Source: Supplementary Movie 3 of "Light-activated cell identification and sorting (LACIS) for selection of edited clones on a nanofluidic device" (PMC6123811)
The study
Primary human T cells are electroporated with Cas9 ribonucleoproteins targeting CXCR4 plus a short DNA repair template. Single cells are placed in NanoPens (0.5 nL chambers connected to a main channel) on a chip, grown into colonies, stained for surface CXCR4, and selected colonies are exported for culture and sequencing.

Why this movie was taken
It illustrates the culture step of the "split export", done 3 to 4 days after loading on clones selected for negative CXCR4 staining. It is a single greyscale view, apparently brightfield, with no fluorescent marker visible. The bright white bars are projected light patterns, not a cell label: with a voltage applied, light on the chip's photosensitive transistors creates a dielectrophoretic force that repels cells. Stated bar settings are 5 µm/s speed and 10 µm line width. The walled vertical chambers are presumably NanoPens and the open area above them the channel; nothing is labelled. Frame interval and scale are not given for this movie.

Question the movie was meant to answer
How do the cells of a colony respond to the moving light bars, and where are they over time?

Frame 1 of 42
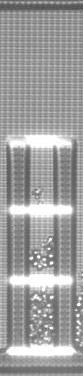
This is a clone of human T cells: one Cas9-treated founder that divided in its NanoPen into a colony of several dozen, assuming no other cells entered. The clone was chosen because it stained negative for CXCR4, consistent with loss of the receptor from the surface, though only sequencing can confirm the edit. T cells grow in suspension, so the pen walls, rather than firm attachment, keep the clone together while nutrients presumably diffuse in from the channel.

The movie tests whether part of the clone can be moved out, leaving siblings behind. Where light switches on the phototransistors, the field in the medium becomes steeply non-uniform. An intact membrane insulates the cell, probably making it less polarizable than the medium, so it is driven from the strong field.

The colony is already split among the bars. Most cells crowd the pen's base, a smaller group sits above the next bar, and a tiny cluster lies nearest the mouth, while the channel holds no evident cells. Most are round and refractile, as intact suspended lymphocytes would be; the uppermost cluster is duller and irregular, perhaps clumped or unhealthy cells. Groups lying just mouthward of bars suggest pushing toward the channel, but one frame cannot show direction. The unlit neighbouring pen also holds cells, a useful comparison.

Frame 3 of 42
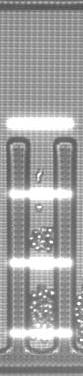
The light bars are now sweeping toward the channel and carrying part of the clone with them, which settles the direction frame 1 left open. The middle group keeps pace ahead of its bar with a steady dark gap, as expected if the T cells are repelled by the field gradient around the light and not by contact. In the neighbouring pen most cells hold still, so flow or crawling is an unlikely cause; only those level with the end of the basal bar shift sideways, away from it, by part of a cell width, so the repulsion reaches slightly past the light.

The crowd at the base responds differently: its rear packs together against the advancing bar while its front covers only about a quarter of the bar's distance, probably because crowded cells obstruct one another. Some overlap the bar, and faint texture behind it suggests a few are being left at the base.

The leading cluster also advances but becomes brighter and elongated, perhaps by reorienting or lifting, so its earlier dullness is weak evidence of poor health. One cell now trails the bar behind this cluster, having probably slipped through the barrier. None has reached the channel.

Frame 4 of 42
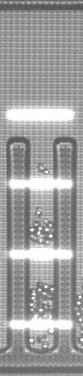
The light bar at the base is now splitting the clone: most T cells are still driven toward the channel, but several have ended up behind it. Distinct round, refractile cells now sit at the pen floor where frame 3 showed only faint texture, which strengthens the idea of leakage. Probably the cells packed against the bar had too little room to advance, and crowding overcame the repulsion, so the bar passed over them. The crowd's front now moves more than before, but at only about half the bar's speed.

The middle group, less crowded, again keeps pace with its bar. The cell that trailed the leading bar has shifted slightly toward the base, probably repelled from that bar's rear side, and the advancing middle group has nearly caught up with it. A straggler can thus be picked up by the next sweep.

The leading cluster now resolves into at least two compact bodies, so its elongated shape was probably cells overlapping or aligned, rather than one stretched cell. It nears the mouth but remains inside.

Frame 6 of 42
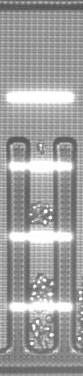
The bar at the base is losing its hold on much of the clone. T cells behind it have increased from a few to a loose population filling the lower pen, while the crowd ahead shrinks. The crowd's front still advances at roughly half the bar's speed, so the bar keeps overrunning cells at the rear; this supports crowding as the limit on transport. The front now bulges at the pen's centre, perhaps because cells along the walls are slowed by drag or feel a weaker push. Some cells behind the bar look elongated or ringed, more likely overlapping or at different heights than changing shape.

The middle group keeps pace with its bar and has absorbed the straggler, becoming one compact cluster. The leading cells have turned lengthwise and reached the pen mouth, level with the wall tips but not clearly in the channel. The neighbouring pen is unlit but not untouched: its cells next to the bar's end move away from the shared wall, and those just ahead of it move mouthward by most of a cell width, as expected if the field fringes past the end of the light.

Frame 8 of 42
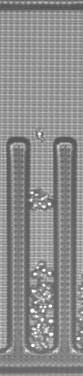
The first members of this T-cell clone have now left the pen: the leading cells cross the line of the wall tips and sit just inside the channel, still as a small cluster. The bars are dark in this frame, so it shows where cells rest without the repelling force. The middle group has moved closer to the mouth and remains compact, with no sign yet of dispersing or rushing into the channel. That fits passive suspended cells that move when pushed, and argues against strong flow through the pen.

At the base, removing the glare confirms poor transport: most cells form a nearly continuous crowd from the pen floor upward, unlike the clear gap kept behind the middle group. A handful at the crowd's front has started to separate and advanced farther than the middle group after the preceding frame, probably because fewer neighbours now obstruct them. Whether the darkness marks a pause or the end of this sweep is unclear.

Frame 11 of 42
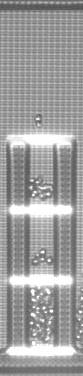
The darkness was a pause: with the bars off the T cells held their places, and they moved again only once the light returned, so the transport depends on the light-induced field, not on flow or crawling. The leading cells are now clear of the pen and lie in the channel as a small lengthwise pair or clump. They and the handful at the crowd's front at first moved slightly farther than their bars, widening the dark gap behind them, as expected when cells that start close to a bar are pushed out to where repulsion fades. The middle group keeps pace with its bar.

The restarted bars also divided the crowd. One came on behind the front handful, which now travels as about five separate, round cells. The dense remainder sits behind that bar, its uppermost cells first displaced slightly toward the base, then following as the bar moved on. Another bar now reaches the pen floor, where some cells touch its glare, so it may start pushing this remainder or leak again. Cells seen at the edge of the neighbouring pen hold still in the dark and then shift by less than a cell width.

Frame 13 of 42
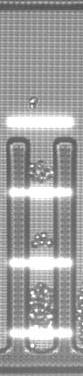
The restarted sweep is collecting most of the dense remainder instead of leaving it behind, but it compacts these T cells more than it moves them. The bar from the pen floor drives the rear forward while the front advances only slightly, shortening the crowd by roughly a third. The bar ahead has moved away, so it no longer explains the slow front. Repulsion probably acts strongly only near the light, so distant cells wait until neighbours press on them; some may also stack at different heights.

One round cell is left at the floor, close to where a cell met the bar's edge earlier, so it was probably overrun, perhaps because it adheres or sits where the force is weak. Other cells now touch the bar's glare, so more may leak.

The leading clump moves farther into the channel, followed by its bar, but also slides sideways by most of a cell width, which the bar, lying straight across behind it, does not explain; weak channel flow is possible. The middle group nears the mouth, and the five-cell group keeps pace; both reshuffle internally, so their members are not rigidly bound together.

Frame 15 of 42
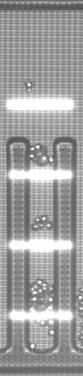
The bar at the base is leaking again: about three round T cells have emerged behind it, mostly near one side wall, while the crowd ahead is squeezed further. Its front advances only slightly as the bar covers several times that distance, so part of the shortening in the last note led to overrun, not transport. Close packing probably gives rear cells nowhere to go, and some may be forced above or below neighbours, where the push could be weaker. The cell left at the floor stays put, consistent with repulsion that fades away from the light.

The middle group has reached the mouth, its foremost cells just short of the wall tips along one wall. It keeps pace but loosens into a slanted arrangement of more distinct cells, showing that these siblings can be rearranged as they are pushed. The five-cell group stays together, and the leading clump travels on through the channel, still sliding sideways the same way, while its members shift around one another, probably overlapping in depth.

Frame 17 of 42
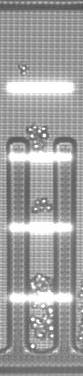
A second batch of the clone is now leaving the pen. Most of the middle group has crossed the wall tips into the channel, with about seven T cells countable there and two or three still visible in the mouth just ahead of their bar, whose glare may hide more. The group stays together without the pen walls and keeps pace with the light, so passing the mouth does not disperse it.

At the base, the bar has overrun much of the crowd: at least a dozen cells now lie behind it, against about three before, and a smaller cluster remains ahead. The crowd's front covers only about a third of the bar's distance. Several freed cells shift slightly toward the floor, probably repelled from the bar's rear side, so one bar pushes siblings in opposite directions.

The five-cell group advances intact. The leading clump now resolves into about three bodies, more than the pair suggested earlier, and keeps its steady sideways drift, perhaps from weak channel flow or uneven repulsion.

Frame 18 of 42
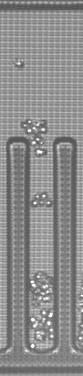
The bars have gone dark for a second time, and without glare the clone's true distribution shows. At the base, the T cells form two populations: a dense upper crowd, extending into the strip the bar just occupied, and a looser one reaching the floor, with only a narrow gap between them. The bar was therefore probably passing over many cells, and the cluster ahead looked smaller than it was because the glare hid its rear. The crowd's front has barely advanced.

The group leaving the pen is also larger than it looked: about a dozen cells can now be counted, including a bright touching pair in the mouth where the bar was. Those two were either hidden or being overrun. Most of their siblings lie in the channel, spreading slightly sideways.

The five-cell group has edged mouthward and rearranged. The leading clump has moved on and sideways, its bodies merging into one compact shape, probably by overlapping in depth.

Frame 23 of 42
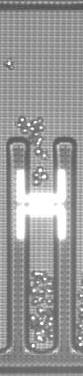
The clone is now being sorted by a reshaped light pattern. In the dark the five-cell group held its place, then moved mouthward as soon as a single bar came on behind it. The light then gained side arms along the pen walls, and these T cells gathered into a narrower cluster near the pen's midline, as expected if the arms repel them from the walls. The lower arms open toward the base; the authors describe pushing the remaining cells back into the pen to keep it clonal, so this half is probably meant for them, though no cell has yet met it.

Left unlit, the basal crowd loosens: its front stays put within a fraction of a cell, while cells spread into the gap between the two populations from both sides, the upper ones moving rearward and some lower ones mouthward, so the gap partly closes. Compressed or stacked cells settling apart would do this.

The mouth pair also separates slightly. The leading clump drifts sideways without any bar near it, and the batch just outside the mouth shifts less in the same direction, favouring weak channel flow over uneven repulsion. Cells in the pen are largely sheltered from it.

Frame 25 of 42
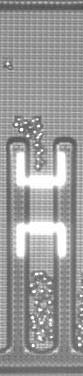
The light pattern is now parting the clone on purpose: the two halves of the projected shape move apart, one driving T cells out of the mouth and the other heading for the siblings at the base. The interval between them holds no visible cells, so this cut leaks nothing, unlike the earlier bars that ploughed through the crowd.

The five-cell group keeps pace with its bar and is squeezed from a loose cluster into a narrow, staggered file near the pen's midline, strengthening the idea that the side arms repel cells from the walls. Some members look dimmer, probably because they have shifted in depth. The mouth pair ahead moves less than half as far, so the file catches up and forms a nearly continuous stream with the batch outside. That batch edges sideways and packs closer at its rear.

The basal crowd's front holds still; the opposing arms approach without reaching it, so their containing role remains untested.

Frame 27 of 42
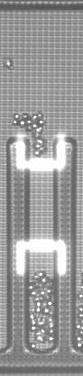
The light is still driving the file of T cells out, but the cells are beginning to back up at the mouth. The bar gains on the rearmost cell, which lags more in the second half of the interval, and the dark gap between them shrinks by nearly half without contact. The file shortens into a compact staggered knot, probably because siblings ahead resist the push, a mild version of the jam at the base. Some of that push probably reaches the batch outside, which edges into the channel and flattens. The side arms now flank the wall tips, where they may discourage exiting cells from spreading around the walls.

At the other end, the opposing half begins to act on the reserve. As its arms come level with the basal crowd's front, the front rows shift baseward by about a quarter of a cell width while the rows below hardly move, the first sign that this light pushes siblings back.

The leading clump and outer batch have almost stopped drifting sideways, so any channel flow must be intermittent, weakening the earlier case for flow.

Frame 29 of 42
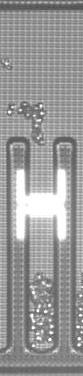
The jam at the mouth eases as the T cells ahead give way. While the bar approaches the wall tips, the rearmost cell keeps pace and the dark gap stops shrinking, unlike at the base, where cells had no open space ahead. The batch outside moves farther into the channel, probably pushed both by siblings behind and by the side-arm tips, which now reach past the walls. It opens into a looser arc, so these siblings still separate readily. No cell slips around the walls.

The pattern then resets to a joined shape in the empty middle of the pen, ready for another pass. Freed of the light, the stream does not slide back; its last cells rest just inside the wall tips, so exit is almost complete.

The opposing bar makes its closest approach and presses the basal crowd further: the front rows move baseward by about another third of a cell width, the next rows less and those near the floor not at all, as expected of a push from the mouth side spreading into a packed crowd. They do not spring back when the light withdraws. The uppermost cells look dimmer, perhaps because they shifted in depth. The leading clump drifts only slightly sideways.

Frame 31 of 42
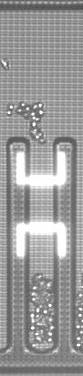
The second splitting pass has begun, but the clone hardly responds because both halves of the light are still too far from the T cells to push strongly. Neither half has cells directly against its leading edge, and the pen between them stays empty, so the first cut still holds.

The last cells of the exiting stream edge only slightly outward, to about the line of the wall tips, as the side arms close in. Bodies there that looked blurred or merged now resolve into separate round, refractile cells, probably by shifting in depth or easing apart. The stream is therefore a chain of several siblings, more than its blurred tail suggested. The batch outside stays almost still.

The basal crowd also holds its front. Its uppermost cells remain partly dull with the opposing bar farther away, which weakens the idea that the bar's approach alone dimmed them. The leading clump creeps sideways and looks more compact, probably by turning or overlapping.

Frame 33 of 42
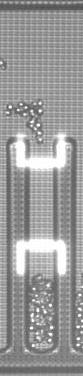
The exiting siblings are rearranging more than they are travelling. The nearer bar halves its distance to the last T cell, yet that cell hardly moves outward, so repulsion must be weak across the remaining gap. It shifts slightly toward the midline as the side arms reach the wall tips, probably because the arms push from both sides. Just ahead, the narrow chain thickens and its round cells change neighbours, so these siblings are at most loosely attached. Part of the outer batch edges farther into the channel, probably nudged by the cells behind.

The basal crowd keeps its front almost in place as the opposing arms draw level with it, retaining the baseward position it was pressed into on the first pass. Its topmost cell dims again, partly restoring the link to the approaching light that the last note weakened; a shift in depth would fit. No cell enters the empty pen between the two halves.

The leading clump drifts sideways and is now partly out of view.

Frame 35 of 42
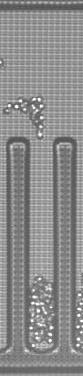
The split is now physically complete: the last exiting T cell has moved just past the wall tips, with its rear rim about level with them, and the pen between it and the basal crowd is empty. The stalled chain moves once the bar comes closer, though at only about a third of the bar's speed, which supports a push that is weak at a distance and grows nearby. As the side arms extend beyond the walls on either side, the last three visible bodies of the chain line up in single file, probably centred by repulsion from both sides. The batch ahead moves farther into the channel too. When the light goes off, none of these cells slides back.

At the base, the opposing half again presses the reserve as it nears: the front and the rows behind it move baseward by a quarter to a third of a cell width. Over the two passes the upper crowd has been pushed back by about one cell width in all, so this light does contain the reserve, if weakly. Its uppermost cell looks sharper once the light is off, again favouring a small, reversible shift in depth. The leading clump continues out of view.

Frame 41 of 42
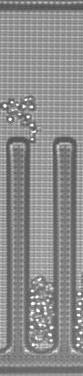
With the light off, the split holds: the basal crowd keeps its front in place and the pen above it stays empty, so this part of the clone remains behind as a reserve. The T cells in the channel behave differently. They stay nearly still at first, then shift sideways together in a brief burst and stop again. The leading clump leaves view at the same time, although it had just edged slightly back. With no light to push them, this supports intermittent channel flow, which barely reaches cells in the pens.

The batch also loosens, and one round cell from the chain moves roughly twice as far as its neighbours, perhaps because it sits higher in faster flow. These siblings are therefore not firmly attached. The chain's hindmost body resolves into two overlapping cells. The last of them then slips about half a cell width back, to the wall tip, so its exit is marginal. Collection downstream is not shown.

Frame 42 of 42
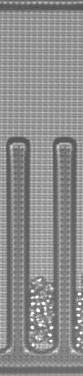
The channel now takes over from the light: every T cell outside the pen is gone within one frame interval, while the basal crowd keeps its front and even its arrangement of cells. Strong medium flow along the channel is the likely cause, since no bars are lit and the cells had only drifted before. The removal itself is not seen, so its direction is unknown and a cut in the recording is possible.

No cell is left on the surface or at the wall tip, so these siblings were not firmly attached. The hindmost cell, whose exit looked marginal, is absent from the pen too, so it was probably exported with the others.

The unmoved cells here and in the neighbouring pen fit dead-end chambers that flow hardly enters, where diffusion would supply nutrients. The clone is thus divided into an exported sample and a larger reserve, but the frames cannot show the exported cells' viability, collection or genotype.

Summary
A single T-cell clone grew into a crowded colony in its NanoPen, and light-induced dielectrophoresis divided it. No frame interval is given, so times are frame numbers. Light creates a steep local field; particles less polarizable than the medium are driven from it [PMC13305033], and intact membranes probably put T cells in that class.

In frames 1–18, successive bars swept small groups toward the channel. The leading cluster left the pen by frame 8, and most of the middle group by frame 17. The dense basal crowd jammed instead, and bars overran many of its cells. In the dark (frames 8 and 18), cells in the pen largely stayed put.

From about frame 23, bars with side arms gathered the five-cell group near the midline and parted it from the basal crowd, while the opposing half pressed the crowd's upper rows back. Exiting siblings backed up at the mouth, then cleared it by frame 35, the hindmost only marginally. By frame 42 the channel was empty, probably through flow, while the basal reserve remained. The exported cells cover about a third of the colony's visible area; the authors call this the first half.

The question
The movie answers this partly: clearly for position, less so for mechanism. Cells ahead of a bar move away without touching it, and small groups keep pace (frames 3–17). Push weakens with distance (frames 31–35), and crowding lets bars pass over cells (frames 4–6, 15–17). Stillness in the dark ties movement in the pen to the light. So does the neighbouring pen, where cells near the bars' ends shift away by up to about a cell width and others hold (frames 1–6).

The opposing half does act on the reserve. The upper crowd moves baseward only while that light is close (frames 25–29, 33–35), by about one cell width in total, and stays there.

The colony starts entirely inside the pen (frame 1), spans pen and channel (frames 11–31), is separated by an empty pen stretch (frame 35), and ends as a basal reserve only (frame 42). Exact numbers, depth, and the exported cells' removal, collection and viability are not resolved.

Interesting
First, crowding limits transport: sparse groups follow bars, whereas the basal crowd compresses and leaks. The exported sample may therefore favour cells at the colony's loose edge. I am confident of the difference, less so of jamming as its cause. Vary colony density, track cells in depth, and compare exported with retained siblings for viability and activation state.

Second, the basal crowd loosens once unlit (frames 18–23), cells closing its internal gap from both sides, and displaced cells in the neighbouring pen creep back toward the shared wall (frames 18–42). This could be passive settling of stacked cells or active T-cell motility. I favour settling, with moderate confidence. Repeat it with an actin inhibitor and depth imaging.

Third, siblings readily change neighbours, yet the leading clump stays together from the pen into the channel. Its cells may be more adhesive, recently divided or unhealthy, or may simply be few and undisturbed. Confidence is low. Stain for viability and division, and block LFA-1, which mediates adhesion between T cells elsewhere [PMC10886500].

